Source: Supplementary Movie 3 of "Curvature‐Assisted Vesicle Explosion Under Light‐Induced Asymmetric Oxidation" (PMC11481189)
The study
The authors make giant unilamellar vesicles, cell-free models of a cell membrane, from the unsaturated lipid DOPC. They enclose a water-soluble photosensitizer, HPTS, inside the vesicles and illuminate them to oxidize the membrane lipids, testing how an unequal amount of photosensitizer on the two sides of the membrane affects the membrane's mechanical stability.

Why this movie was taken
It is an example of one vesicle followed under continuous irradiation. The vesicle encloses 10 mM HPTS in sucrose solution and sits in glucose solution. Red is the fluorescence channel of the rhodamine-labelled lipid (Rh-DPPE, excited at 561 nm), which marks the membrane; the authors note for similar images that some HPTS signal may be mixed in. HPTS is excited with a 405 nm laser. Single panel, line-scanning confocal, 20x objective, images acquired at 50 frames per second; described as real-time. Printed clock runs from 0.00 to 23.94 s; whether 0 s is exactly the start of irradiation is not stated. Scale bar 10 µm.

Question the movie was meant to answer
Do the shape, size and integrity of the vesicle membrane change during illumination, and if so when, where and how fast?

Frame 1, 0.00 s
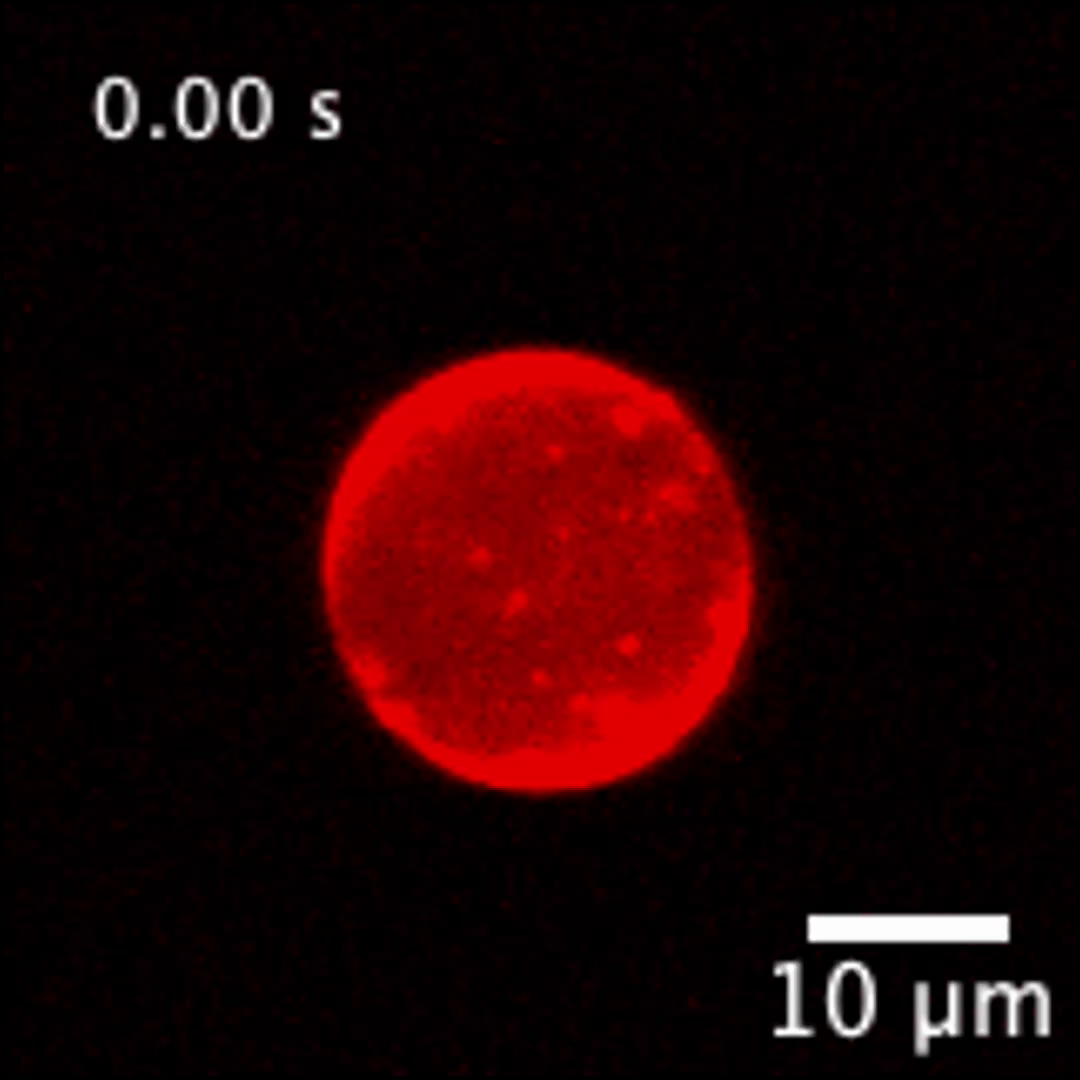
The system is a giant unilamellar vesicle: a closed, fluid DOPC bilayer about two lipids thick, here enclosing sucrose and 10 mM HPTS, with glucose outside. The bilayer holds these solutes in while water passes slowly across it, so area and enclosed volume together set shape and tension. Each DOPC carries two chains with one double bond. Excited HPTS probably generates singlet oxygen, which in other work adds hydroperoxides at those bonds. The peroxide group moves toward the water, so each lipid takes more area and the membrane becomes thinner and softer; further oxidation can cut chains and make the bilayer leaky. With the dye only inside, the inner leaflet may be oxidized more, and the experiment asks whether that mismatch bends or breaks the membrane.

At the start the vesicle is intact and nearly spherical, about 21 by 22 µm, with a continuous Rh-DPPE contour and no visible gap or outward bud. The slight elongation suggests little excess area, or low tension. Bright spots across the interior and uneven thickening along opposite arcs of the rim suggest extra lipid, perhaps small inner vesicles or tubes, though saturation and polarized excitation could broaden the arcs. The diffuse interior signal may be HPTS bleed-through or out-of-focus membrane, so it cannot yet be read as retained dye.

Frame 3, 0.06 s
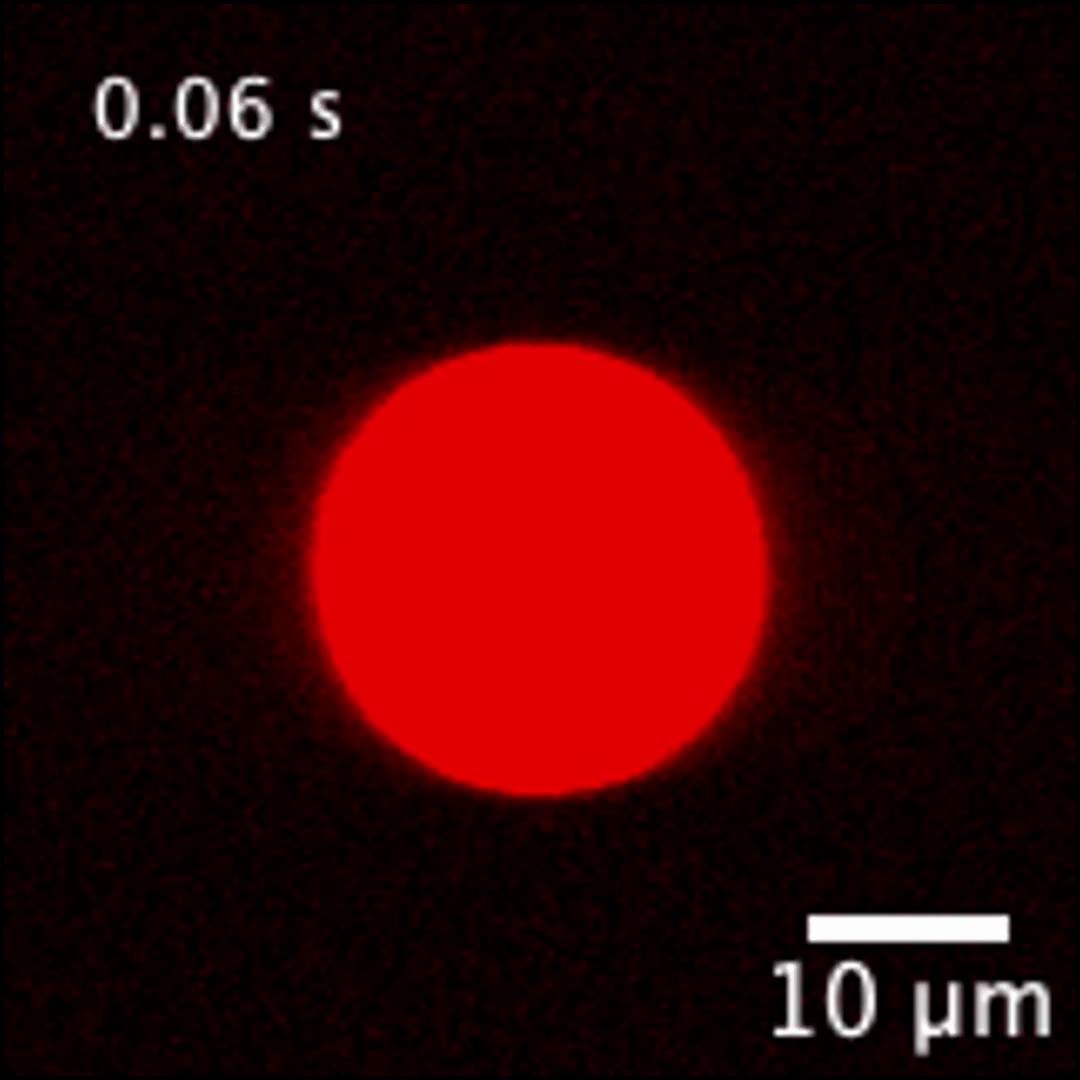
The enclosed HPTS has probably just been excited: within 0.06 s the whole lumen goes from dim to uniformly saturated, far too fast for Rh-DPPE to redistribute from the membrane. The simplest reading is that the 405 nm laser came on during this interval and HPTS emission spilled into the lipid channel. If so, lipid oxidation is only beginning. The dye fills the vesicle up to a smooth, closed edge with little signal outside, so the bilayer still holds its contents, although the glare could hide a small pore or the inner lipid structures, which need not have disappeared.

The outline is now rounder and wider, about 22.7 µm across. Real swelling to that size would need roughly 15% more volume, and water cannot plausibly cross the bilayer that fast, so most of the growth is probably glare from the bright lumen. Rounding through a rise in tension remains possible but unproven.

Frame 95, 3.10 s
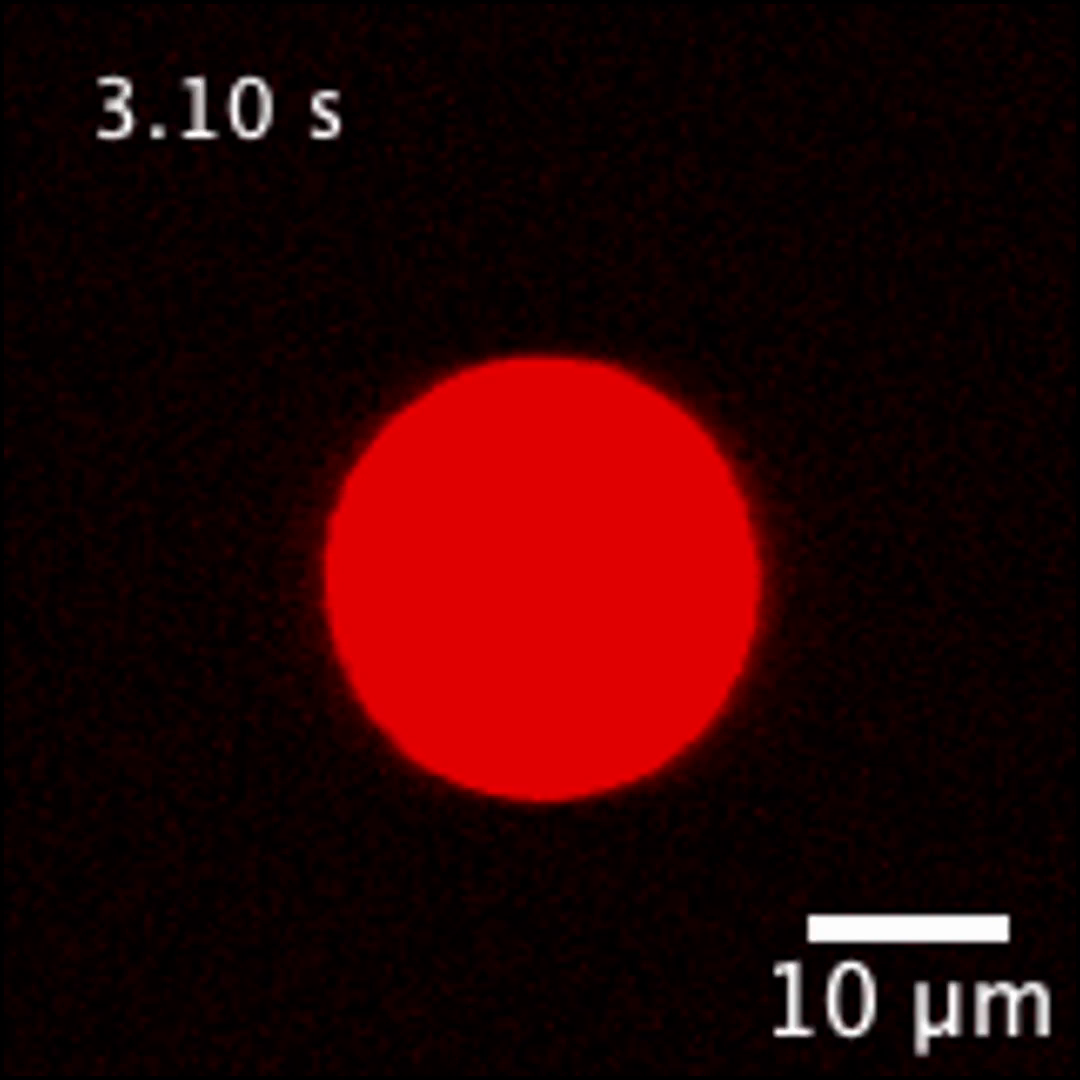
The vesicle stays closed through its first three seconds of illumination, with no visible bud, gap or plume of dye, so any lipid oxidation has not yet produced an opening that can be seen here. The apparent outline shrinks from about 22.7 µm across to roughly 21.7 by 22.2 µm, mostly in the first second, while the glow just outside the membrane fades. Fast-then-slow fading fits photobleaching of the enclosed HPTS, which would pull the glare inward. Dye leakage could also dim it, but the saturated lumen hides how much dye remains.

Real contraction is a weaker explanation: it would need about 10% of the volume to leave, too much for water to cross intact DOPC in this time without a large osmotic difference. The returning slight elongation, close to the starting shape, makes the earlier possibility of tension-driven rounding less likely. Peroxidized DOPC may already be adding membrane area, but the glare would mask small fluctuations or inward tubes.

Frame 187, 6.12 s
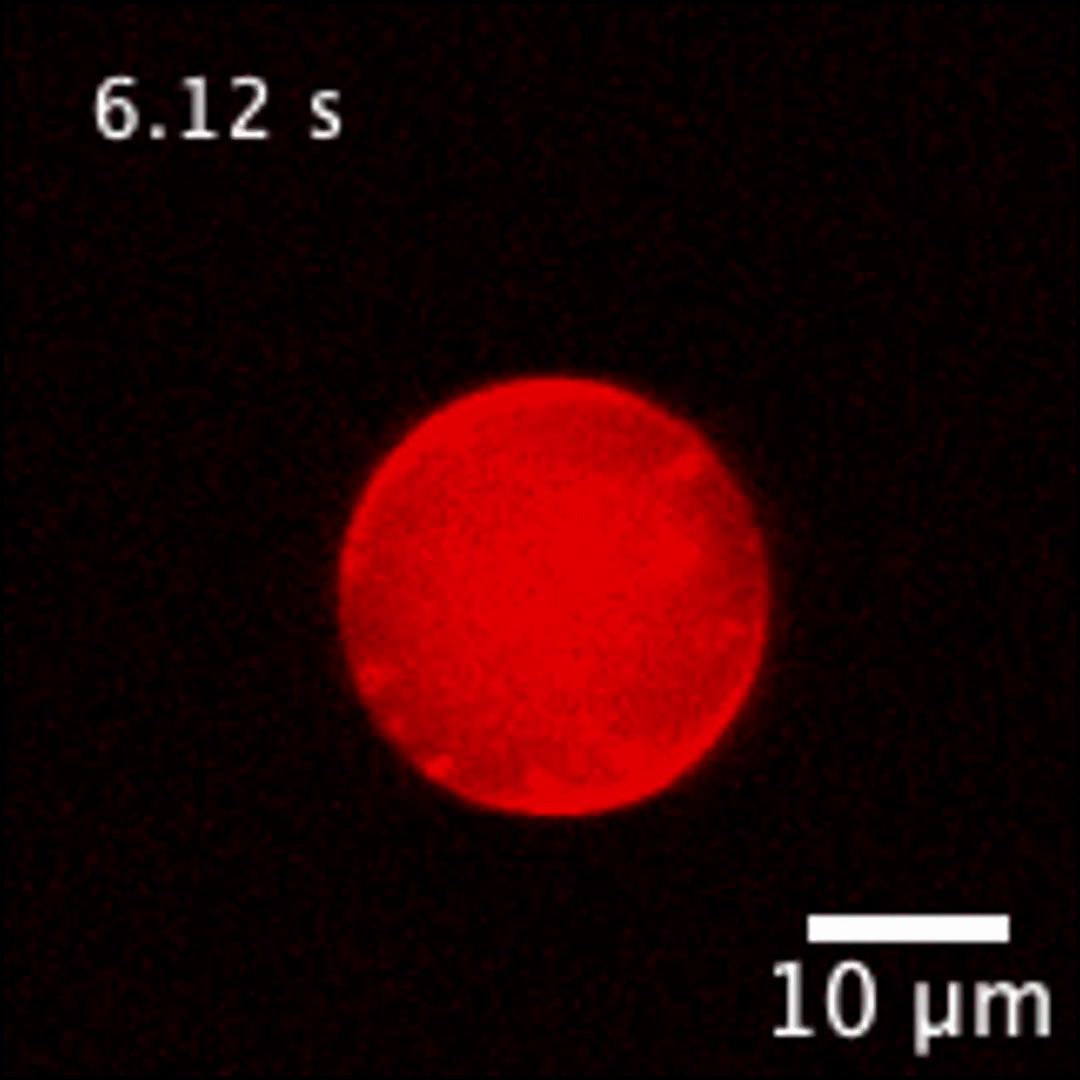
The vesicle is losing HPTS signal from its lumen while its membrane stays closed. The lumen falls out of saturation from about 4.6 s, first beside the membrane and then inward, until by 6.12 s the Rh-DPPE contour is again distinct and unbroken. The edge-first order need not mean dye is escaping there: a small dye should mix across this lumen in a fraction of a second, and a thick optical section collects less dye near a sphere's edge. Photobleaching probably dominates, though slow leakage through pores too small to see would look similar. If dye is being destroyed, oxidation should be slowing, but lipid damage already done remains.

With less glare, the vesicle measures about 21.3 by 21.8 µm, close to its starting size, which supports glare as the cause of the earlier apparent growth and shrinkage. Bright spots just inside the membrane suggest that internal lipid survived, but do not show new, oxidation-driven budding.

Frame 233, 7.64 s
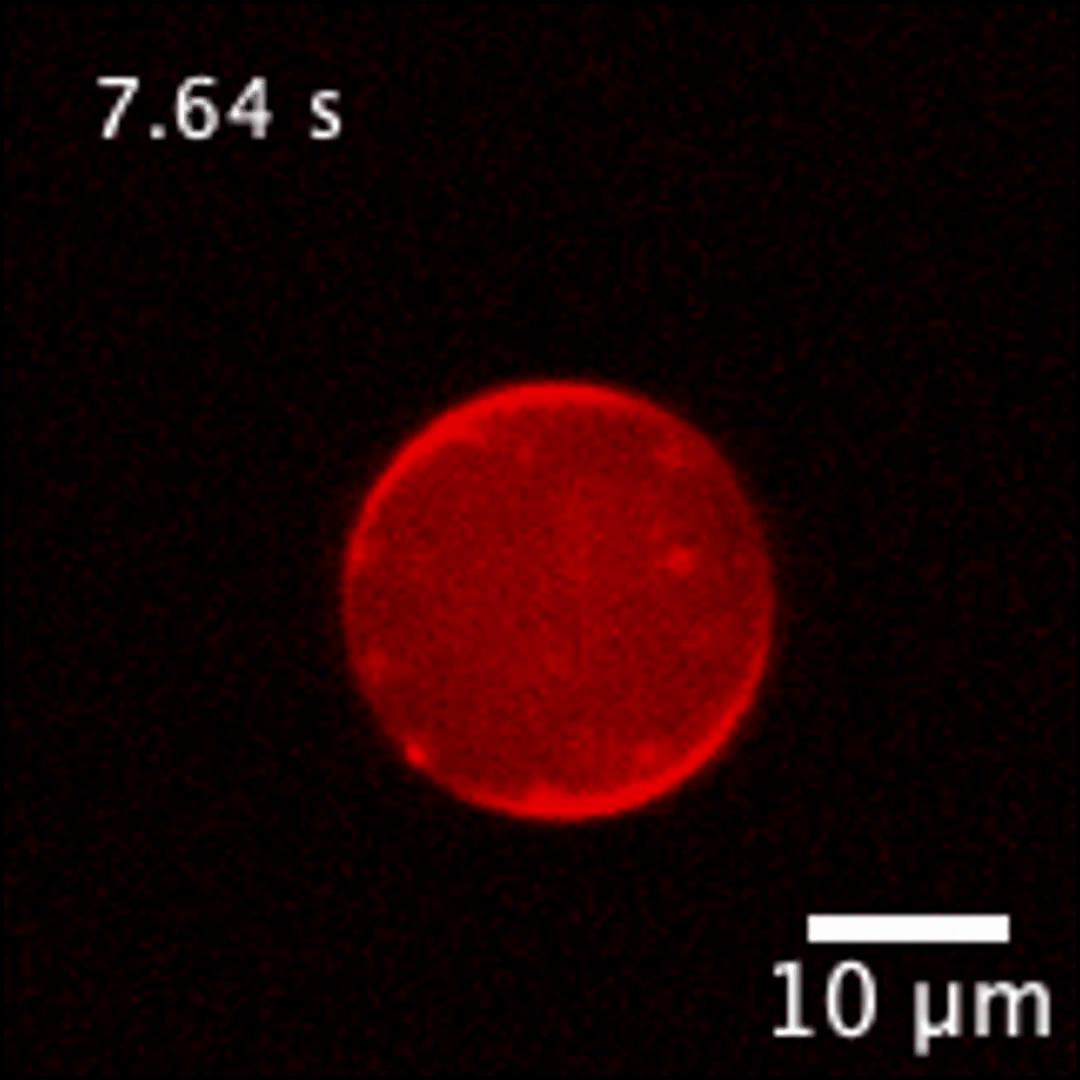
The vesicle keeps dimming inside while its membrane holds its shape. The HPTS signal falls smoothly throughout the lumen over these 1.5 s, with no plume or gap, and the Rh-DPPE contour stays closed at about 21.4 by 21.8 µm, unchanged within error. Photobleaching remains the likelier cause, though slow leakage through invisible pores is not excluded.

The unchanged outline says something about the lipids. In other work, fully hydroperoxidized membranes expand by roughly 15–20%, and at fixed volume that extra area should appear as fluctuations, buds or tubes. Here the contour stays smooth, so either oxidation is still limited or the new area is stored where this section cannot show it.

With less glare, small lipid-rich spots stand out, most of them against the membrane and one apparently farther inside. Those near the membrane shift only slightly, as attached tubes or small vesicles might. Similar spots were present at the start, so they are probably being unmasked rather than formed. The brighter opposite arcs have also reappeared where they began.

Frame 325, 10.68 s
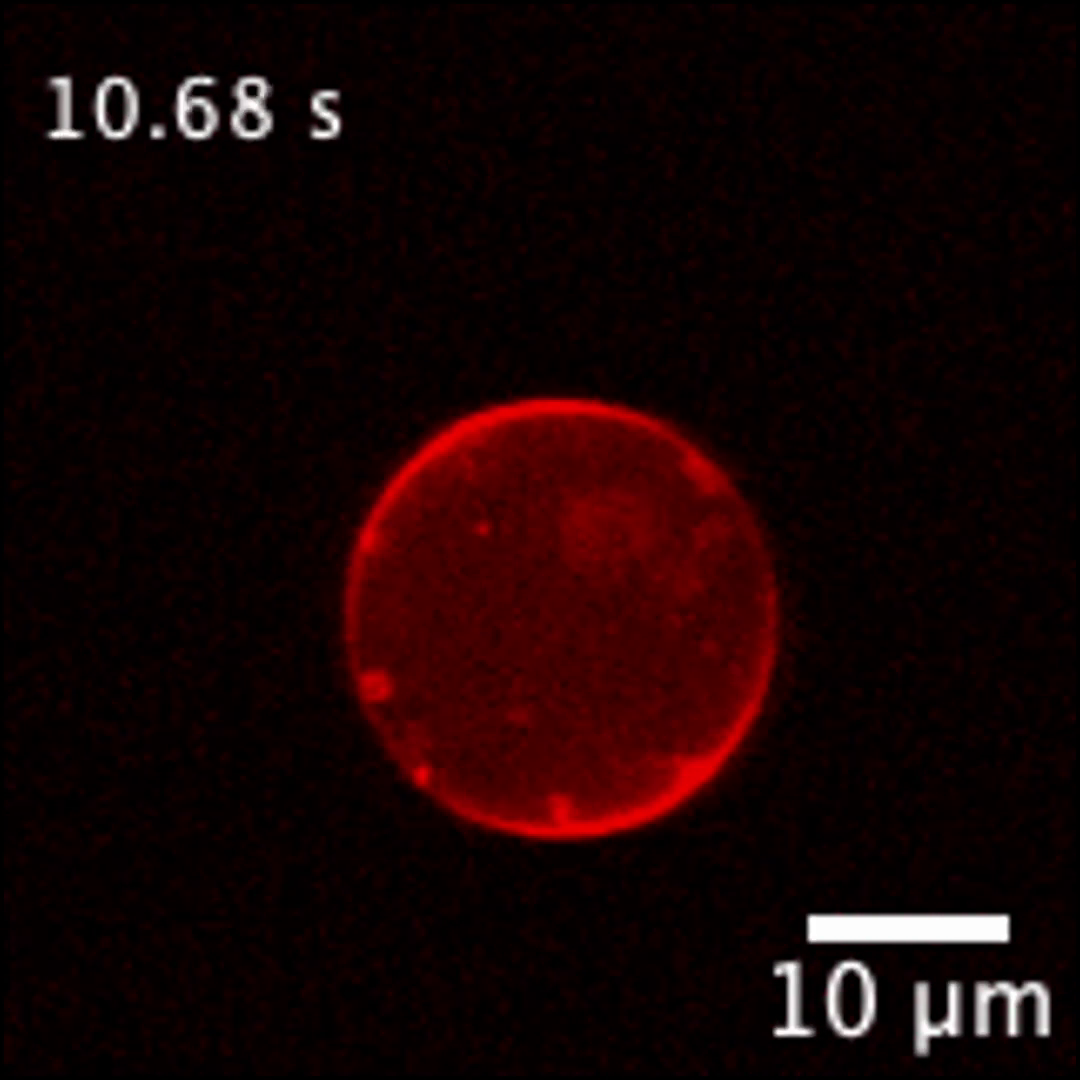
The vesicle still holds its size and closed shape while the luminal HPTS signal keeps falling. The dimming is already under way before the focal plane shifts at about 9.6 s, so refocusing does not explain all of it. Bleaching with some invisible leakage still fits, and singlet-oxygen production is probably falling too. Back in sharp focus, the Rh-DPPE contour is smooth and unbroken, about 21.4 by 21.9 µm, so no net area or volume change is detectable; its displacement of roughly 1 µm is drift.

The sharper section shows several lipid-rich bodies against the inner face of the membrane, one faintly ring-like as a small vesicle or bud would be, and a diffuse patch deeper in the lumen, probably out-of-focus lipid. None projects outward. Expansion of a more oxidized inner leaflet would favour such inward curvature, but spots were present at the start and the focal shift brings different ones into view, so growth during illumination is unproven.

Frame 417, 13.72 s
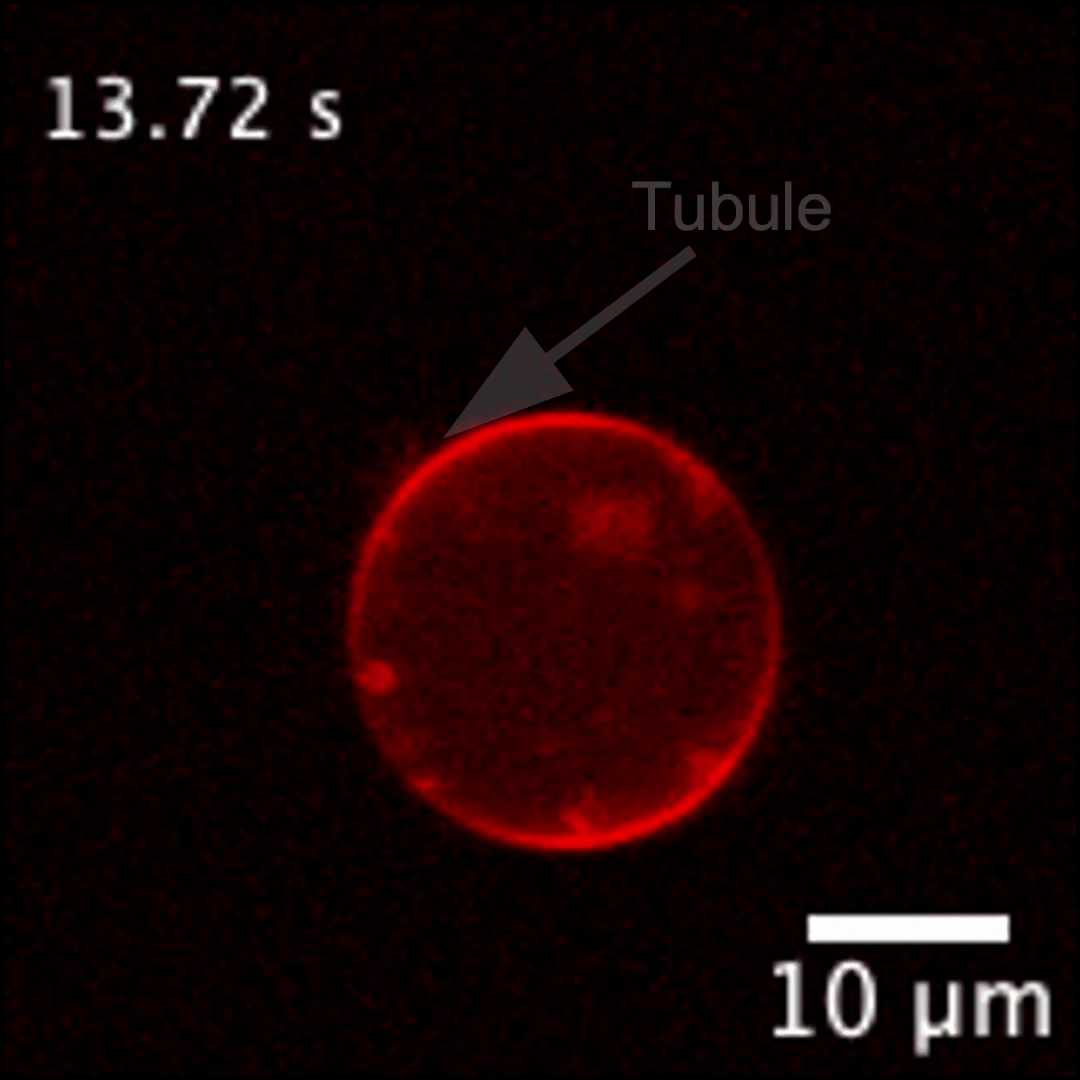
The vesicle first stretches slightly out of round, then rounds up as it starts to push membrane outward: a first sign that its bilayer has spare area to release. From about 11.8 to 12.9 s its long diameter grows by 0.4 to 0.5 µm while the short one hardly changes and the contour stays sharp, and by 13.5 s it is back near 21.3 by 21.7 µm. Meanwhile, from about 12.7 s, a faint Rh-DPPE fringe rises steadily beside one stretch of bilayer, reaching 1 to 2 µm beyond it at the authors' "Tubule" arrow by 13.72 s. Focus is steady, so emergence is likelier than a refocusing flicker, although the fringe is too blurred to show a tube's shape.

Oxidation probably supplies the extra area, and the tubule may take it up: so slight an elongation stores only a few hundredths of a percent of the membrane, about what 1 µm of tube 100 nm wide would use. The outward direction weakens my earlier expectation, since a more expanded inner leaflet alone should bend inward. Singlet oxygen can cross the bilayer, and peroxidized lipids may redistribute or HPTS binding may change, so the outer leaflet could gain relative area. Alternatively, existing lipid may have everted. The inner lipid bodies persist and the lumen keeps dimming.

